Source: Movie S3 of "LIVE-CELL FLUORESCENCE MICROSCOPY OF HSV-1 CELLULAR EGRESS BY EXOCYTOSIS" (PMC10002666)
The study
The authors built fluorescent HSV-1 strains and filmed infected cells to study how virus particles travel through and leave cells, comparing viruses and cell types.

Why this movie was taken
It is a long time-lapse following the distribution of virus particles in infected cultures. Vero cells (African green monkey kidney epithelial line) were infected at high multiplicity with HSV-1 IH02, which carries a red capsid tag (mRFP-VP26) and a pH-sensitive green tag on glycoprotein M. Cells were chosen at 4 h post-infection because capsid tag was present in the nucleus. Single panel: magenta is presumably mRFP-VP26; grey is a transmitted-light view; no green channel is evident. Confocal, 60x objective, one image every 60 s. The legend gives 4 to 8 h post-infection, but 155 frames would cover about 2.6 h, so exact start and end are uncertain. No clock is printed. Images were drift-corrected, so black borders shift. Scale bar 10 µm according to the figure legend.

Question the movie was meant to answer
Where is the capsid signal in and around the cells, and does its distribution change over time?

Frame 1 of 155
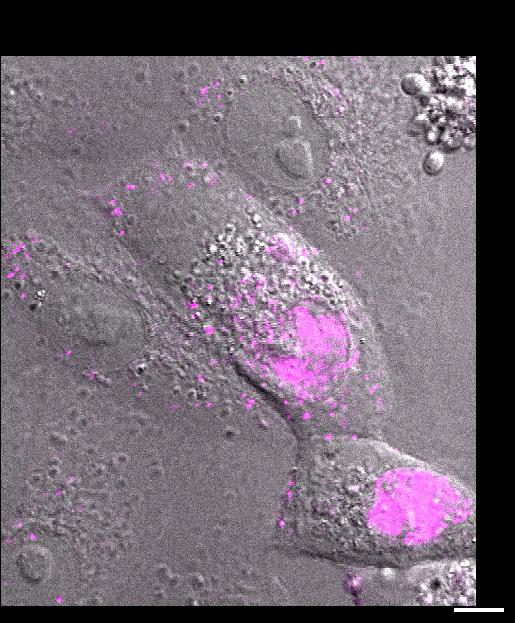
Herpes simplex virus 1 has turned the nuclei of two Vero cells into capsid factories. mRFP-VP26, which should be the magenta signal here, sits on the outer capsid shell. From other work, capsids assemble and are packed with DNA in the nucleus, bud through the inner nuclear membrane, lose that envelope at the outer one, and enter the cytosol. Microtubule motors carry them to Golgi- or endosome-derived membranes, which wrap them and deliver virions to the cell surface. The movie asks how capsid signal redistributes along this route.

The two cells look to be at different stages. The lower one holds VP26 almost entirely in its nucleus, in broad masses with gaps, and shows few cytoplasmic spots. The cell above it also has a loaded nucleus, but many spots lie in its vesicle-rich cytoplasm and toward its edges, so egress has probably begun. Nuclear signal this dense cannot separate assembled capsids from unassembled VP26.

Neighbours with clear nuclei and visible nucleoli lack obvious nuclear VP26 yet carry scattered spots, which could be inoculum particles or virus released nearby. Spots also line the lower cell's margin and its contact with the upper cell; one frame cannot show which cell made them. The blebbed, rounded cell at the edge is probably dying.

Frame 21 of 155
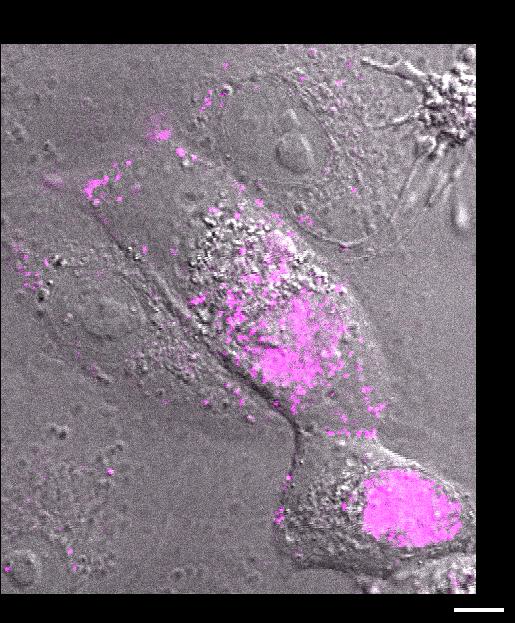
The upper cell appears to be moving more capsids into and through its cytoplasm. Over about 20 minutes, VP26 spots become denser and brighter among the vesicles beside its nucleus, while the nucleus stays loaded, so new capsids could be replacing those that leave. Wrapping probably occurs among these vesicles, but no membrane marker shows it.

The same cell pushes its far edge outward by several micrometres, and scattered VP26 spots there give way to larger clusters at the two advancing corners. Microtubule transport toward the periphery would explain this, with particles collecting at or near the plasma membrane; released virions stuck to the surface would look similar. More spots also gather near the contact with the lower cell.

The lower cell still keeps most VP26 in its nucleus, now spread more evenly, with little cytoplasmic signal, so its egress lags. The blebbed cell has sent out long, thin processes after frame 11, which fits late apoptosis but does not prove it.

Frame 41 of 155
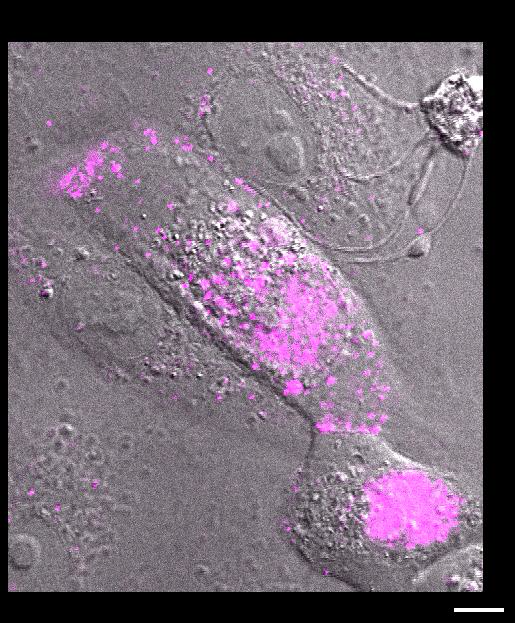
The upper cell is still exporting capsids and is now concentrating them at particular edges. At one corner of its far edge, which has crept outward a few more micrometres, VP26 clusters have grown into a broad patch, while the other corner keeps only smaller, scattered spots. At its contact with the lower cell, clusters form and shift along the boundary but signal persists there. Spots have also become more numerous between this contact and the nucleus.

Many spots span about a micrometre, so they are probably groups of particles. In other work, HSV-1 glycoproteins gE/gI direct virions to cell junctions, and release favours certain surface sites. Something similar may happen here, but the frames cannot separate docking inside from release and retention outside.

The upper nucleus remains loaded, so export has not visibly exhausted its supply. The lower nucleus stays full with little cytoplasmic VP26, so spots at the contact more likely come from the upper cell. The blebbed cell has condensed, supporting the view that it is dying.

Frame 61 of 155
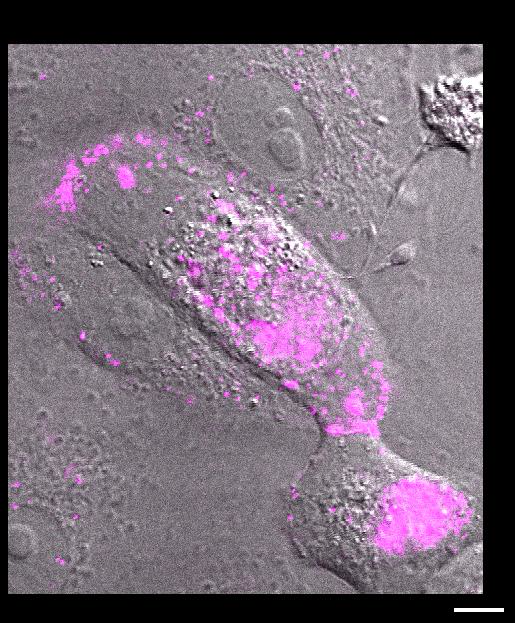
The upper cell is building up virus at two opposite ends, its far edge and its junction with the lower cell. At the junction, separate VP26 spots merge into a nearly continuous band about 10 µm long. The band breaks up midway, when signal masses along the adjacent free margin, then re-forms with a large cluster just behind it. This turnover suggests particles are still arriving and rearranging, rather than sitting as a fixed deposit. At the far edge, the corner patch compacts and then spreads along the rim. A cluster a few micrometres wide lies behind it at frame 58, one sits at the rim instead at frame 59, and another lies behind at 61. Groups of particles may be moving outward within a minute, although one image per minute cannot link the clusters, and a moving membrane fold carrying bound virus could look the same. Polarised transport and retention at the membrane could both contribute.

The upper nucleus stays loaded, but its VP26 becomes densest on one side and grainier elsewhere. Capsids may be regrouping there, though cytoplasmic clusters over the nucleus or a focus shift could look similar. The lower cell's nucleus changes outline yet still holds nearly all its VP26, so its export still lags.

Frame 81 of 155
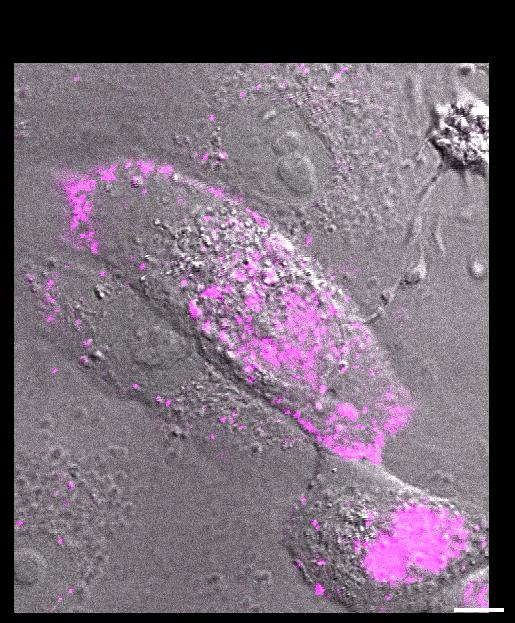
The upper cell keeps feeding virus to its two ends and starts lining a third stretch of membrane. At the junction, the thin VP26 band thickens into a compact plug by about frame 70, then spreads into a broader patch. A dense cluster lies on the flank facing the left-hand neighbour at frames 65–66, and from about 70 a chain of spots lines that flank. Clusters a few micrometres wide come and go behind the junction and the far rim within a minute or two, as expected if groups of particles arrive and disperse, though movement through the focal plane could do the same. Beside the junction, the free margin bulges outward by several micrometres and its VP26-covered area roughly triples, while the far edge stops advancing and its total stays level.

The upper nucleus ends patchier, but a brief focus change at frame 65 shows it densely filled while the thin neighbours blur, so the patchiness is weak evidence for loss.

The lower nucleus stays packed, yet VP26 spots in that cell's cytoplasm and margin roughly double from about frame 62. Limited export of its own capsids has probably begun, although virus caught from outside remains possible. A granular cell below it shows a dense VP26 patch at the field edge from about frame 76, perhaps a third producing cell.

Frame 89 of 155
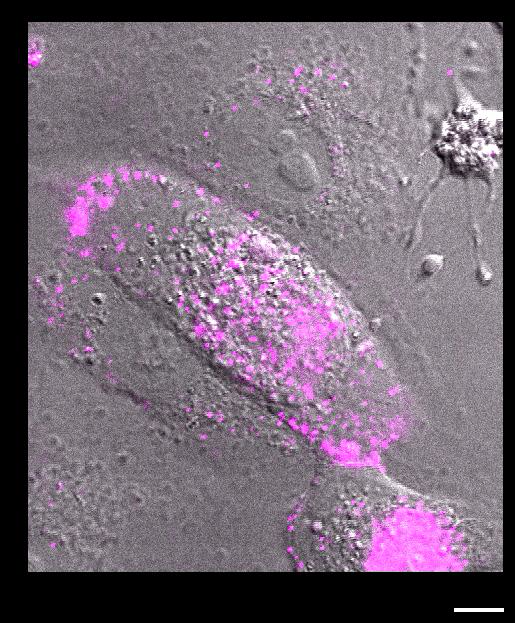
The upper cell still holds a large nuclear store of VP26 while it keeps supplying both ends. A brief focus change at frame 82 shows its nucleus densely filled, while signal at the far edge nearly disappears, and the nucleus looks patchy again one minute later. The patchiness is therefore at least partly a matter of focal plane, and export need not be outpacing assembly. The far-edge clusters probably lie in a thin, flat part of the cell, whereas junction signal persists through the change, so it may extend up the contact.

At the junction, VP26 is again a plug by frame 84, a thinner band by 85–86 and a compact patch by 89, with clusters behind it changing within minutes. Continuing arrival and rearrangement fit this best. Far-edge clusters likewise regroup into a dense corner mass.

The lower nucleus stays packed, but spots around it and along that cell's outer margin are now two to three times as frequent as in the first hour. Their persistence over many frames fits continuing egress of its own capsids, though external virus remains possible. The granular cell below keeps its dense VP26 patch until the field drifts off it. The dying cell's long process toward the upper cell breaks up or retracts.

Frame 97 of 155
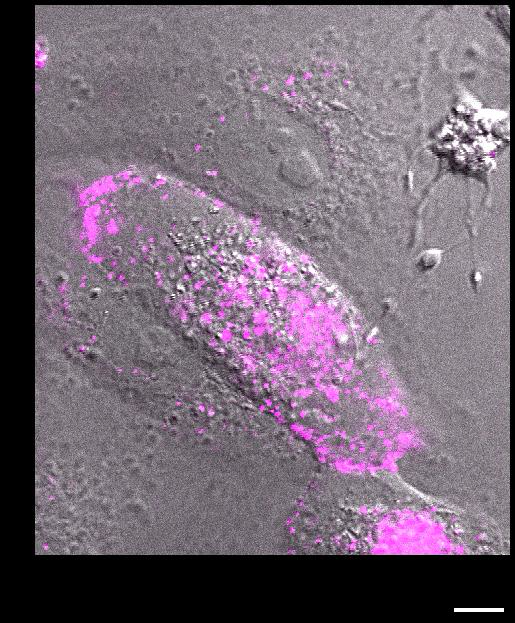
The upper cell is spreading virus along the contact again and packing more into the bulge beside it. The compact VP26 mass at the junction flattens within a minute or so and joins the chain already lining the flank toward the left-hand neighbour, so that by frame 96 a nearly continuous band runs along the contact and up both flanking margins. A cluster a few micrometres wide appears near that flank at frame 90 and is gone by 92. Another builds at the bulging free margin by 96, then breaks into smaller groups, and VP26-covered area there nearly doubles over the interval. New clusters also lie between nucleus and junction at 97. Pulsed delivery followed by spreading along the membrane is plausible, though shifts through the focal plane could contribute.

At the far edge, the corner mass likewise stretches into elongated patches along the rim without a clear gain in total signal.

The band stays on the upper cell's side, and little VP26 appears in the lower cell just beyond it. Virus is therefore accumulating at the contact without visible bulk transfer, although single particles could cross unseen. Both nuclei remain loaded. Spots in the lower cell continue to increase, mostly around its nucleus and along its outer margin and not behind the contact, which favours its own egress over transfer.

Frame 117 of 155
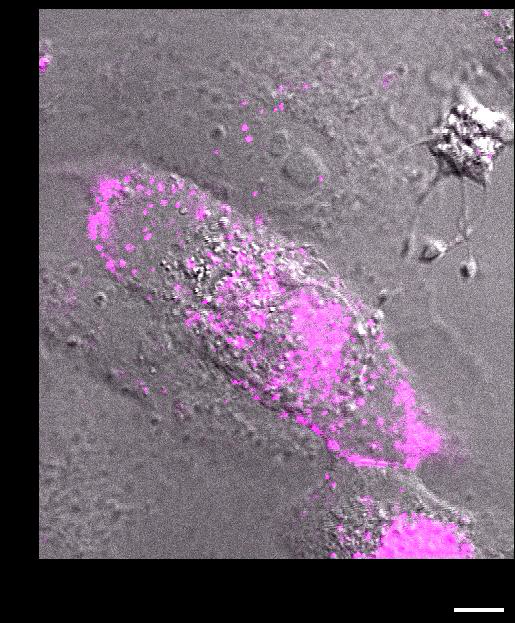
The upper cell is shifting its main store of peripheral virus from the contact itself to the free margin beside it. The contact keeps a VP26 band that narrows to a thin, nearly straight line, while the adjacent bulge changes from a small cluster to a dense mass running several micrometres up the margin. This mass loosens around frame 107, pushes out a lobe at 114 and is compact again by 117, as the bulge advances by about 3–5 µm. Fewer large clusters remain between nucleus and contact, so some may have moved into the bulge. Continued delivery with retention at a protruding membrane would explain this, but virus released and held on the surface would look the same.

The far edge draws back slightly and its VP26 area falls a little, while the rim stays lined and distinct spots spread behind it. The cell therefore seems to favour its new protruding end, and virus accumulation follows that change. Spots in the neighbouring cells fade by 117, probably partly because focus moved.

Both nuclei remain loaded. The lower cell keeps several spots in its vesicle-rich cytoplasm and along its left margin, about three times as many as in the first hour, even as spots in the other neighbours fade. This supports slow egress from its own nucleus; bulk transfer across the contact remains unseen.

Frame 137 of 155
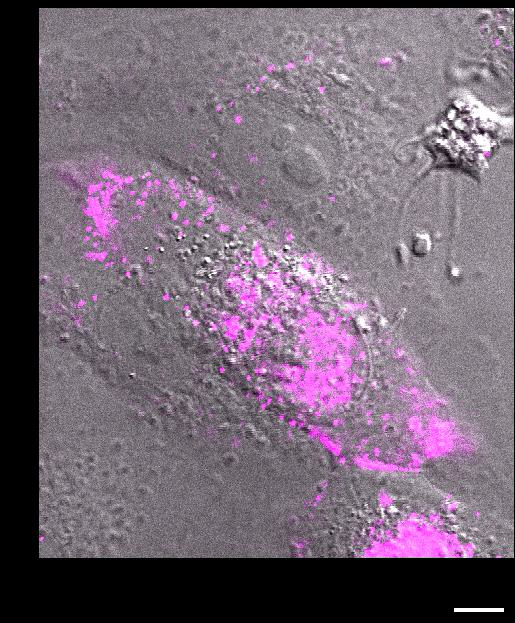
The upper cell packs more virus into the protruding tip beside the junction and consolidates its older linings. The chain of VP26 spots along the flank facing the left-hand neighbour thickens into an almost solid line by about frame 127, meeting the contact band at the corner; by 137 a gap has opened there, leaving two bars. The margin above the bulge loses much of its lining as the mass concentrates at the tip, which advances a few micrometres. Delivery to the tip, or sliding of retained particles along the membrane, could explain this.

At the far edge, the rim lining breaks into spots and regroups as an elongated patch.

The upper nucleus looks patchy around frames 127–130 but is dense again by 137, so its store is not visibly exhausted. Spots reappear in the left-hand neighbour but stay sparse in the upper one, so focus is probably only part of the reason for their earlier fading.

The lower cell keeps about the same number of cytoplasmic and marginal spots, with a few larger VP26 clusters now just outside its still-packed nucleus. Its limited egress appears to be continuing, with particles perhaps gathering at wrapping membranes, though uptake from outside or focus could contribute.

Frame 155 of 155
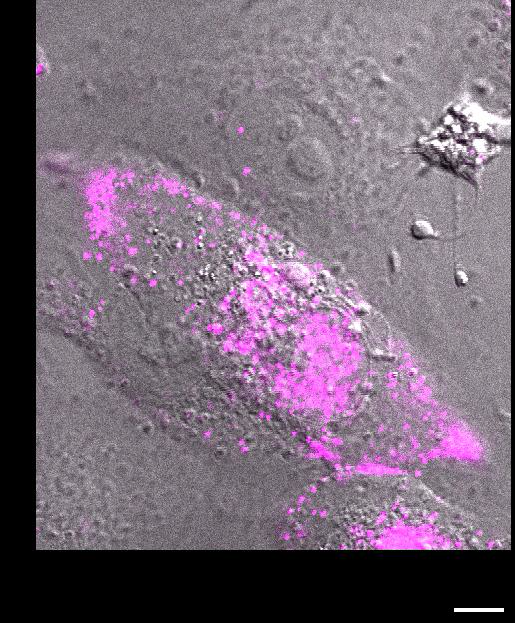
The lower cell steps up its egress. VP26 spots grow and multiply in the vesicle-rich cytoplasm around its nucleus from about frame 146, roughly doubling the area they cover, and distinct spots line or lie just inside its left margin by 155. Their build-up near a loaded nucleus continues a gradual rise that has been visible for more than an hour, and fits export of its own capsids. Those trailing from the junction corner could instead be virus from the upper cell. Focus may also contribute, since the spots of the upper neighbour fade by 155.

The upper cell keeps its virus at the same sites. Its tip mass extends up the margin at 151–154 and compacts again by 155, as the tip advances about 3 µm. The contact band shortens to a central bar, while the far-edge patch becomes denser and broader.

Over the movie, the upper cell redistributes capsid signal first to its advancing far edge and junction, then to a newly protruding tip, without visibly emptying its nucleus, so assembly probably continues alongside export. Without the gM signal, enveloped and released virions cannot be distinguished from internal capsids.

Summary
Herpes simplex virus 1 builds capsids in the nucleus. From other work, capsids then cross the nuclear envelope, travel along microtubules, gain an envelope at cytoplasmic membranes and leave at the cell surface. At the start, the upper cell already has a VP26-loaded nucleus and many cytoplasmic spots, while the lower cell holds nearly all its VP26 in the nucleus. During the first hour, the upper cell's far edge advances and its VP26-covered area there grows several-fold, then levels off. Clusters at its contact with the lower cell merge, disperse and re-form over minutes, and from about 70 min a chain also lines the flank beside the contact. After the first hour, the free margin near the contact bulges, advances and becomes the main site of new accumulation, forming a dense tip by 154 min, while the contact band thins. The upper nucleus stays loaded, so new assembly probably accompanies export. The lower cell gains cytoplasmic and marginal spots gradually from about 60–70 min, with a further rise after about 145 min, consistent with slower egress. The upper and left-hand neighbours never show obvious nuclear VP26, but a cell at the lower field edge shows a dense VP26 patch around 75–83 min.

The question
The movie answers this partly. Capsid signal lies in the nucleus, in the vesicle-rich cytoplasm beside it, and at selected edges, and its distribution clearly changes. In the upper cell, scattered peripheral spots (frame 1) become edge and contact clusters (frame 41), a rim lining and contact plug (frame 89), and then a tip mass beside a thin contact band (frames 117 and 155). The lower cell changes gradually (frames 62–155). The movie does not show whether peripheral signal is inside cells or released and held outside, because no gM signal is evident. Focus shifts (such as frames 65 and 82) prevent reliable measurement of nuclear loss, and the lower nucleus is partly out of view in the second half.

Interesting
First, VP26 gathers at protruding edges: the far edge while it advances, then the tip. In other Vero-cell work, Rab6 secretory vesicles carry HSV-1 outward and collect at adherent corners, extensions and cell junctions, even in cells without detectable capsid expression [PMC11406995], so the virus may be following an existing secretory route. Retention at the membrane could also contribute. The coincidence is clear; the cause is uncertain. Imaging Rab6, microtubules and gM, then separately blocking microtubules or actin, could test this.

Second, the contact band stays mainly on the upper cell's side without visible bulk transfer. In other work, gE and gI promote delivery to junctions [PMC8704881], and most HSV-1-infected Vero cells exclude a second infection by 2 h [PMC4810564], so the already infected lower cell may resist entry. I am moderately sure of the asymmetry, but not of its cause. Differently coloured viruses, uninfected partner cells and gE-null virus would help.

Third, neighbours carry spots yet gain no obvious nuclear VP26 in about 2.6 h, and the lower cell starts visible egress at least an hour after the upper one. Incoming genomes may be silenced or delayed, or the spots may be only attached virus. The difference is clear, the explanation a guess. An early-gene reporter, entry assays and longer imaging could separate these.

